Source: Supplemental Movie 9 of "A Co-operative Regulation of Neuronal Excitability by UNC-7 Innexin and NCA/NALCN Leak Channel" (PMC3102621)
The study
The authors combine mutations in the gap junction protein UNC-7 and in the NCA channel, put back normal or altered UNC-7, and examine movement, drug response, synapse morphology and muscle recordings.

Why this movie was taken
It is one of a set of locomotion movies comparing wild type, mutants and animals carrying UNC-7 transgenes. The animal is an nca(lf); unc-7(e5) triple mutant: nca(lf) means loss of both channel subunits, NCA-1 and NCA-2, and e5 is an unc-7 null allele. A pan-neuronal promoter drives Cys-less UNC-7, in which all four extracellular cysteines are changed to alanine, a change predicted to prevent gap junction formation. The view is a single panel with one worm on a pale background, apparently plain transmitted light; no fluorescent marker is described for it. No labels, clock or scale bar are visible in the frames supplied; frame interval and exact age are not given.

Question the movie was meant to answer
How does a triple mutant expressing Cys-less UNC-7 in its neurons move and hold its body?

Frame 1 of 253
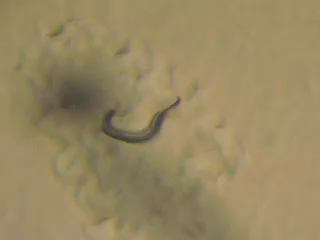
The system is the motor circuit of one *C. elegans*: interneurons drive cholinergic and GABAergic motor neurons, which contract body-wall muscle on one side while relaxing it on the other. Normally this alternation sends a smooth bend along the body and pushes the worm over the agar. NCA channels leak cations and help keep neurons excitable. UNC-7 forms gap junctions that couple premotor interneurons to motor neurons, and may also act as unpaired hemichannels. From other work, animals lacking NCA stop suddenly and straighten, or "faint" (PMC5638609), unc-7 mutants kink and rarely go more than a body length forward (PMC2694797), and losing unc-7 can partly offset the NCA defect. This animal lacks both but carries neuronal Cys-less UNC-7. A return of halting would suggest that UNC-7 acts without forming gap junctions; continued kinked movement would suggest that those junctions are needed.

At the start, the worm holds one deep, open bend through its midbody, with one end hooked sharply and the slender opposite end nearly straight. Muscle on the inside of the bend is therefore probably shortened relative to the outside. Taper alone does not show which end is the head, because either end can look thin at this resolution. One frame also cannot separate a passing phase of a wave from a held posture, so paralysis or rescue cannot yet be judged.

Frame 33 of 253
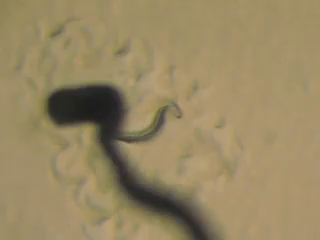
The worm's motor system is active at one end while the trunk stays nearly still. The slender end curls steadily, from almost straight to a tight hook by the current frame, with its bend facing opposite to the midbody's. Muscle on the other side of the body has therefore probably shortened there. The midbody keeps its deep curve and place on the agar, so this local bend has not yet become a travelling wave that moves the animal.

The curl begins while the pick (the dark tool) is still out of focus above the plate, so a touch need not have triggered it. The pick later covers the opposite end, but contact cannot be confirmed. The mobile slender end is probably the head, since foraging swings are made there. An active head with a quiet trunk does not yet point to NCA-like halting: in companion movies, both the nca(lf) animal and the triple mutant without a transgene move the head before the prod while the trunk stays put.

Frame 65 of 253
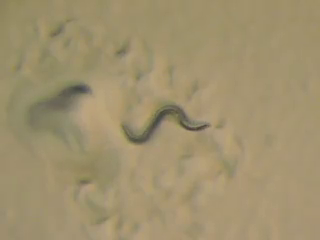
The worm's motor circuit now drives a coordinated forward run, so this animal is not paralysed. While the pick presses down beside the rear of the body, the leading end swings but gains little ground. After the pick lifts away, that end pushes forward and bends again, and the trunk and finely tapered tail follow through bends that stay almost fixed on the agar. Each bend is therefore passing from head to tail along the body, an active wave rather than a push from the tool. This settles the orientation: the mobile end is the head.

The pick's mark in the agar lies close to the tail, so mechanosensory neurons there probably excited the forward interneurons (PVC, AVB) and B-type motor neurons. In other work, unc-7(e5) touch neurons respond poorly and Cys-less UNC-7 restores their response (PMC7010410), so the transgene may help this worm feel the prod. The bends look smooth rather than kinked so far. NCA mutants can also move briefly when prodded, so the test of Cys-less UNC-7 is whether this run lasts or stalls.

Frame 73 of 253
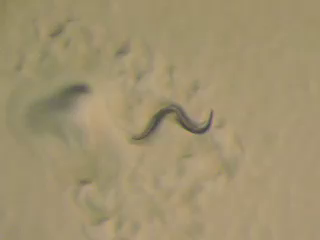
The motor circuit keeps the forward run going after the prod, with a new bend being made at the head as an old one leaves the tail. The head swings steadily to one side, deepening the curve behind it, so neck muscle on the inside of that curve is probably shortening. The midbody crest stays nearly fixed on the agar while the body slides through it. The tail follows around the rear curve and flattens as it leaves, showing that the worm is making ground rather than only waving its head.

In other work, B-type motor neurons sense the bend ahead and pass it rearward, and UNC-7 junctions couple AVB to these neurons. If Cys-less UNC-7 cannot form those junctions, other drive must be carrying this wave. No halt has appeared yet, but the run is short and probably touch-evoked, so it cannot show whether halting has been restored.

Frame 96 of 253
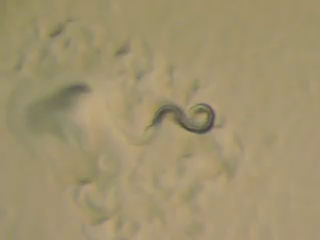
The forward run slows as the worm bends its head and neck into an almost closed loop. At first both ends move together: the tail draws along its own groove while the head sweeps inward, so the body is still advancing. Once the nose has curled inside the bend, the tail slips forward at only about a third of its earlier rate and the midbody crest barely moves. The nose then reaches back toward the trunk, so head muscle still changes length while propulsion fades.

The bend is smooth but much deeper than those behind it. Muscle on its inner side is probably strongly shortened, perhaps because head motor drive outlasts the signal that should switch the bend to the opposite side. A deliberate sharp turn is another possibility. The slowing could also be a pause before a reversal, or the start of an NCA-like halt; against a halt, fainting animals in other work straighten (PMC5638609), the opposite of this tight coil.

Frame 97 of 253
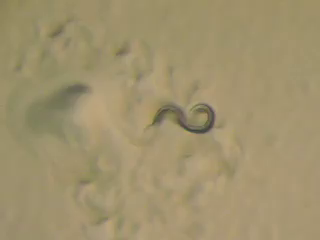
The worm holds its posture over this single-frame step: the head and neck stay coiled in the same near-closed loop, and the trunk bends behind them keep their shape and place. The nose does not visibly reach further toward the trunk, and the thin tail tip shifts too little to count as a new stroke or as renewed progress along its groove. Muscle on the inside of the head loop therefore probably remains shortened, with no sign yet of the opposite side taking over.

This fits the slowing already described, but one frame is too brief to tell a true halt from the turning point of a head swing. It neither strengthens nor weakens the case that Cys-less UNC-7 restores NCA-like halting. The useful test is whether the loop now persists, passes rearward as a bend, or unwinds into a reversal.

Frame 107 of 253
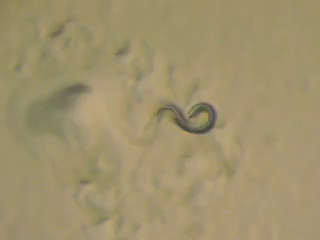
The worm has not halted: its motor circuit is still driving forward movement, which carries the head around its own loop until the nose reaches, or nearly touches, the trunk. The tail advances along its groove at the same time, leaving an empty track behind it, while the midbody and loop stay almost fixed on the agar. Both ends therefore gain ground along one path, as expected if the bends are passing rearward relative to the body, so this is more than head muscle moving alone. The slowing I read at frame 96 as a possible halt now looks like a brief lull.

The loop persists, so muscle on its inner side probably remains shortened in each segment that enters it, perhaps because the switch to the opposite side is late. The part just behind the nose looks straighter, which may be the first easing of that bend. Continued slow propulsion weakens the case for restored NCA-like halting so far, although the prod may still be sustaining it.

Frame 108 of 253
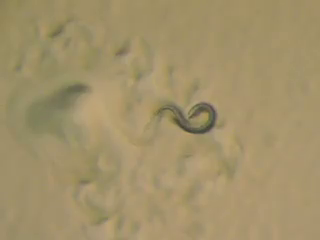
The worm holds its posture across this single-frame step: the head stays curled with the nose beside the trunk, and the loop, midbody and tail keep their shape and place. Muscle along the inside of the loop is therefore probably still shortened, and the head shows no clear switch to the opposite bend. The faint difference at the thin tail tip is too small to count as progress or backing up.

One still step cannot separate a halt from slow forward movement, so it leaves the case for or against NCA-like halting with Cys-less UNC-7 where it was. The nose now lies against or very near the worm's own body. If it is touching, nose touch neurons such as ASH, FLP and OLQ could promote a reversal, as in other work, so a stop or backing up from here would not by itself point to an NCA-like halt.

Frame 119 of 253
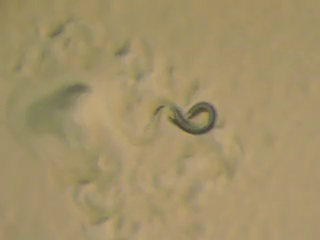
The worm keeps crawling slowly forward, and its head has probably crossed its own trunk. A dark, pointed tip emerges on the far side of the trunk, roughly in line with the head, and lengthens a little through the interval. The rear crest thins as more of the tapering tail slides through it, though the tail tip is hard to separate from its groove. The loop itself barely shifts, so successive segments are probably shortening muscle on the same side as they enter it, as expected of a travelling wave.

The nose therefore seems already to have been passing the trunk at frame 108, rather than lying beside it. Contact there has not provoked a visible reversal. Perhaps forward drive outweighs nose touch input, or the touch is too gentle. Sustained propulsion further weakens the case for an NCA-like halt, but the deep loop still suggests imperfect control of bending, or a deliberate sharp turn.

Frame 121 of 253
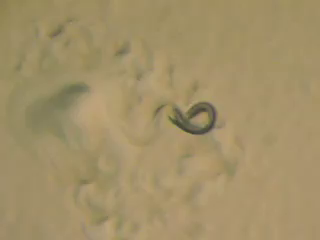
The worm keeps its posture over these two frames, with any forward progress very slight. The head loop and the trunk beneath it stay in place, so muscle on the inside of the loop is probably still shortened, and no opposite bend or reversal has begun. The dark tip beyond the trunk looks narrower and perhaps a touch longer, and the crest near the tail seems a little thinner, but both shifts are too small to confirm continued propulsion.

That tip is most likely the nose. It lies in line with the head strand that entered the trunk from inside the loop, and it has lengthened while the tail's part of the crest has been emptying, as expected if the head is passing across the body from one side to the other. Its fine point is not a reason to call it a tail, because this worm's head also looks thin when seen edge-on. So short a lull does not count as an NCA-like halt, and the role of Cys-less UNC-7 stays open.

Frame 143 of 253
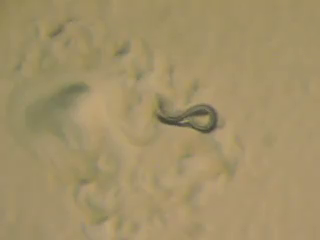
The worm drives on out of its tight turn, and its head now switches to the opposite bend. The tip beyond the trunk lengthens steadily, crosses the old groove onto fresh agar, then hooks away from the loop's curve, so the head's motor neurons have probably shifted contraction to the other side. Meanwhile the trunk strand behind the crossing shortens to a stub and seems to slip beneath or beside the neck, leaving a hairpin with the rear body along the front. The loop barely shifts as the body threads through it, as expected of a travelling wave.

Growth at this tip together with loss at the opposite strand identifies it as the head: a retreating tail would have gone back along its old groove instead. The late switch has now come, so the circuit is not locked in one bend. Continued propulsion again argues against an NCA-like halt, so there is no sign yet that Cys-less UNC-7 restores halting, although lingering effects of the prod remain possible.

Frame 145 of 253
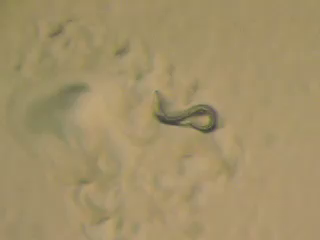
The worm largely holds its tight turn over these two frames, with the loop and the paired body strands staying in place. Muscle on the inside of the loop is therefore probably still shortened. The hooked head now shows clearly as a slender segment bent sharply away from the stem, which supports the opposite bend described at frame 143. It looks slightly longer, but the whole picture sharpens at the same moment, so most of that gain need not be fresh movement.

Between the two strands, the pale gap where the rear body lay looks a little wider, as if the tail is still being drawn along toward the loop. The head's motor neurons have thus probably switched sides while segments farther back still hold the older bend, the order expected of a wave that starts at the head. No reversal or uncoiling is visible, and so short a hold cannot be called an NCA-like halt.

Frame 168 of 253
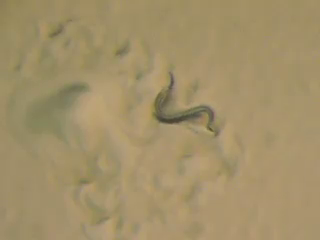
The worm crawls forward out of its hairpin, and its motor circuit now alternates bends from one side to the other. The rear body draws back along its groove and around the loop, leaving a pale empty track, while the head advances and curls. The loop therefore opens mainly because the rear body slides out of it, with little uncurling of the loop itself: the strand at the rear of the loop thins as ever more tapered tail passes through. The curved front becomes a second, oppositely facing bend that stays nearly fixed on the agar, and by the end the head has extended and turned back the other way. Muscle activation has probably switched sides at the front again, without the earlier delay.

Late in the interval the whip-like tail appears and flicks sideways out of the groove. With that fine tail at the far end, the head switch proposed at frame 143 is confirmed. Since the pick lifted, the worm has moved forward by roughly one body length on smooth bends, about where unc-7 mutants usually seize up in a kink (PMC2694797). Continued propulsion argues further against NCA-like halting, so Cys-less UNC-7 has not visibly restored it.

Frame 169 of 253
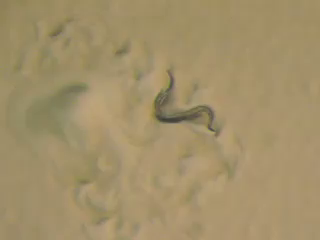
The worm mostly holds its S-shaped posture over this single-frame step, with the two opposite bends staying in place on the agar. Muscle is therefore probably still shortened on one side in the front half of the body and on the other side in the rear half, the standing pattern through which a travelling wave moves the worm. The slender end nearer the pick's mark appears to reach out and curve slightly more, but the picture sharpens too, and the opposite end shows no matching advance. This could be the start of a small swing at that end, but it does not establish forward or backward progress.

Nothing here changes the reading at frame 168: alternating bends show that the motor circuit can still drive both sides, and a one-frame hold is not an NCA-like halt. Whether Cys-less UNC-7 restores halting depends on whether the worm keeps crawling now that the tight turn has opened.

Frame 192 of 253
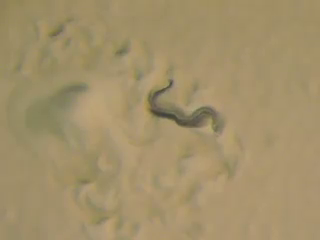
The worm stops crawling forward and begins to back up: from about frame 173 the head withdraws steadily along the groove it had just made, by a little under a tenth of the body length. The body behind it feeds tailward, and the rear bend fills with thicker body where only the tapering tail had been. The interneurons have probably switched from forward drive (AVB and B-type motor neurons) to backward drive (AVA and A-type motor neurons).

The tail itself hardly gains ground, although its whip-like tip is no longer clear. The nearly straight trunk takes up the difference by sagging into a new bend with a small angular step, so the worm folds as well as slides. In other work, unc-7 mutants back up smoothly at first, then kink and stop progressing (PMC2694797), so weak backing with an angular bend fits unc-7-type poor coordination. The front end keeps its curves, unlike the straightened arrest of NCA mutants, so an NCA-like halt with Cys-less UNC-7 is not shown.

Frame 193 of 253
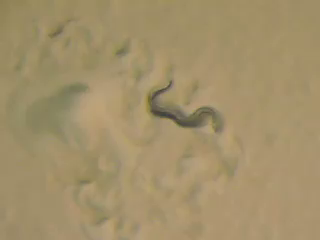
The worm holds its folded posture over this single-frame step, with both ends and all the trunk bends staying in place. Muscle therefore probably remains shortened on alternating sides along the body, with no visible new bend or handover between sides. The thin head may draw back very slightly along its groove, but the shift is too small to count as continued backing. The angular step in the trunk looks a little smoother, but the whole picture is refreshed at this frame, so this need not be muscle relaxing.

One still step cannot separate a pause in the reversal from a halt, so the effect of Cys-less UNC-7 stays open. An NCA-like halt would require both ends to stop and the front to straighten, and the head and neck here stay strongly curved.

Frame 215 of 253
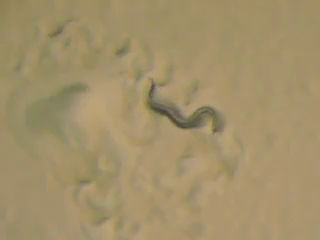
The worm goes on backing slowly, then its head makes a swing. The head first draws back along its own groove, by almost another tenth of the body length, then at about frames 211–213 it leaves the groove, swings sideways and straightens, so muscle on the inside of that bend has probably relaxed as the opposite side gained tension. The tail gains at most a sliver of ground, the trunk holds its folds, and the angular step eases into a smoother curve.

During a reversal the head trails and would stay in its track if it only followed, so the sideways swing means that the head's motor neurons are bending it locally while the trunk creeps back. Head swings with little propulsion could reflect poorly coordinated backing, as in unc-7 mutants, or partial NCA-like stalling with Cys-less UNC-7, but continued movement rules out complete paralysis.

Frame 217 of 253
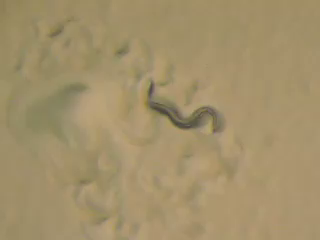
The worm largely holds its folded posture over these two frames, so the trunk muscles probably keep their alternating pattern of shortening, and neither the tail nor the trunk bends make visible progress. The head stays out of its old curve and nearly straight, so the sideways swing at frame 215 has neither reversed nor clearly grown into a new bend. The neck's junction with the trunk now looks like a sharp corner instead of a rounded turn. If real, bending is concentrated in a short stretch of body, as in unc-7-type kinking, but the picture also sharpens here, so the corner may only be easier to see.

The head tip seems slightly shorter, perhaps drawn back, but this is too faint to count as further backing. The brief hold is no longer than earlier lulls, so NCA-like halting with Cys-less UNC-7 remains unproven.

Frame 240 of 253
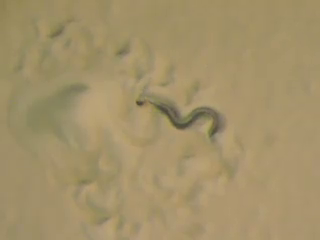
The worm's head switches its bend to the opposite side while the body creeps backward. After a brief hold, the tail extends by about a twentieth of the body length and curls inward. The neck's corner with the trunk then opens into a nearly straight line before the head tip hooks the other way, so muscle has probably relaxed on one side there and shortened on the other. The corner at frame 217 was therefore not a fixed kink.

The tail's gain shows that the reversal started earlier is still going, weakly. The deepest trunk bend also drifts slightly toward the head over the agar, as expected of a backward wave that slips instead of gripping. The head swings on its own schedule while it is towed back, so head motor neurons are not silenced. Movement so long after the prod argues against a sustained NCA-like halt, so Cys-less UNC-7 has not clearly restored halting, although weak propulsion could still reflect a partial effect.

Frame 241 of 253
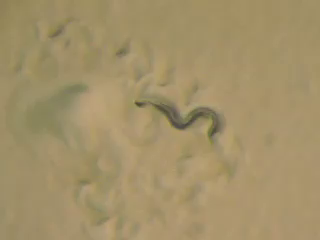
The worm largely holds its posture over this single-frame step: both trunk bends keep their shape and place, so muscle there probably remains shortened on alternating sides. The head tip looks slightly more extended and less hooked, as if the newly made bend were already easing. The picture also sharpens here, however, so this may not be real muscle relaxing.

At the opposite end a fine, pale point now shows beyond the dark portion, as expected of the whip-like tail, which had been hard to see while the rear body lay thick and blurred there. It fits the tail leading a slow reversal while the head swings. One frame cannot show whether that backing continues or has stalled, so whether Cys-less UNC-7 restores halting remains open.

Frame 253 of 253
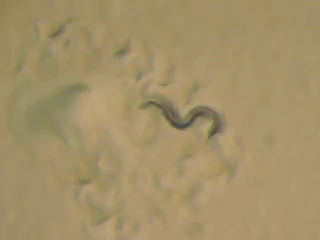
The worm keeps backing to the end of the movie, but slowly and with little propulsion. The head draws back a little along its path, and its hooked tip rounds into a smooth bend, so shortening of muscle on one side is now probably spread over a longer stretch of the front. The trunk bends stay nearly fixed and the tail gains almost nothing. Its fine point fades from view, which at this contrast need not mean that it moved.

The motor circuit thus still makes bends on both sides, but its backward wave no longer carries the body far. This could be poor unc-7-type coordination or partial NCA-like stalling with Cys-less UNC-7. The front stays curved and the head keeps moving, unlike the straightened arrest of fainting NCA mutants (PMC5638609), so this animal gives no sign that UNC-7 acts without gap junctions; one worm cannot exclude it.

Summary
In this worm, interneurons excite motor neurons that shorten body-wall muscle on alternate sides, so bends pass along the trunk and push it over the agar. Early on (frames 1–33) the midbody keeps a deep curve while the head bends. After the pick presses down near the tail, the worm runs forward (by frames 65–73), with the tail following the head's path. The head then bends into a near-closed loop (96–108), crosses its own trunk, switches to the opposite bend and leads the body out (119–168), about one body length of forward travel since the pick lifted. From about frame 173 the worm reverses slowly: the head withdraws along its groove, thicker body fills the rear bend, and the trunk folds. The head swings to the other side (212–240) while the tail gains only a little ground.

The head can be followed through the crossing, and the whip-like tail appears at the opposite end by frame 168, so the late movement is backing rather than a tail feeding forward.

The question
The movie answers partly. The triple mutant with Cys-less UNC-7 is not paralysed. It makes mostly smooth bends on both sides, holds one unusually deep turn, and ends in a weak reversal with brief angular bends (192, 217) but no fixed kink. It never freezes. In the companion movies, the nca(lf) animal and the triple mutant given normal UNC-7 both run briefly after the prod and then stop almost completely: only about a tenth of the outlined body area changes over 24 frames. Here at least a quarter always changes, as in the triple mutant without a transgene, which also turns deeply and then backs up. So this clip gives no sign that Cys-less UNC-7 restores NCA-like halting. It is one animal per genotype over a short time, so a partial or variable effect is not excluded, and the movie cannot settle whether UNC-7 acts without gap junctions.

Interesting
1. Propulsion is strongest after the pick's press and fades later. Touch may briefly supply excitation that the circuit cannot sustain alone. In other work, unc-7(e5) touch neurons respond poorly and Cys-less UNC-7 restores their response (PMC7010410), so the transgene may act partly through touch. The fading is clear; its cause is a guess, since contact was not confirmed. Calibrated touches and unprodded controls, with calcium imaging of AVB and B-type motor neurons, would test this.

2. The head bends until the body crosses itself. This could be a normal omega-like turn or a late switch between sides. The loop and crossing are clear. The animals carrying C191A UNC-7 or no transgene also bend deeply, so the Cys-less protein need not be the cause. Comparing turn depth, duration and ventral bias across genotypes, with calcium imaging of the head motor neurons SMD and RIV, would separate these.

3. The worm changes from forward to backward with no visible new touch, and its head swings while the trunk creeps back (173–253). The unc-7(e5) mutant has extra gap junctions between the backward interneuron AVA and forward B-type motor neurons (PMC2694797), so the two drives may interfere. Confidence is good for the reversal, low for this cause. Imaging A- and B-type motor neurons together would show which drive is active.

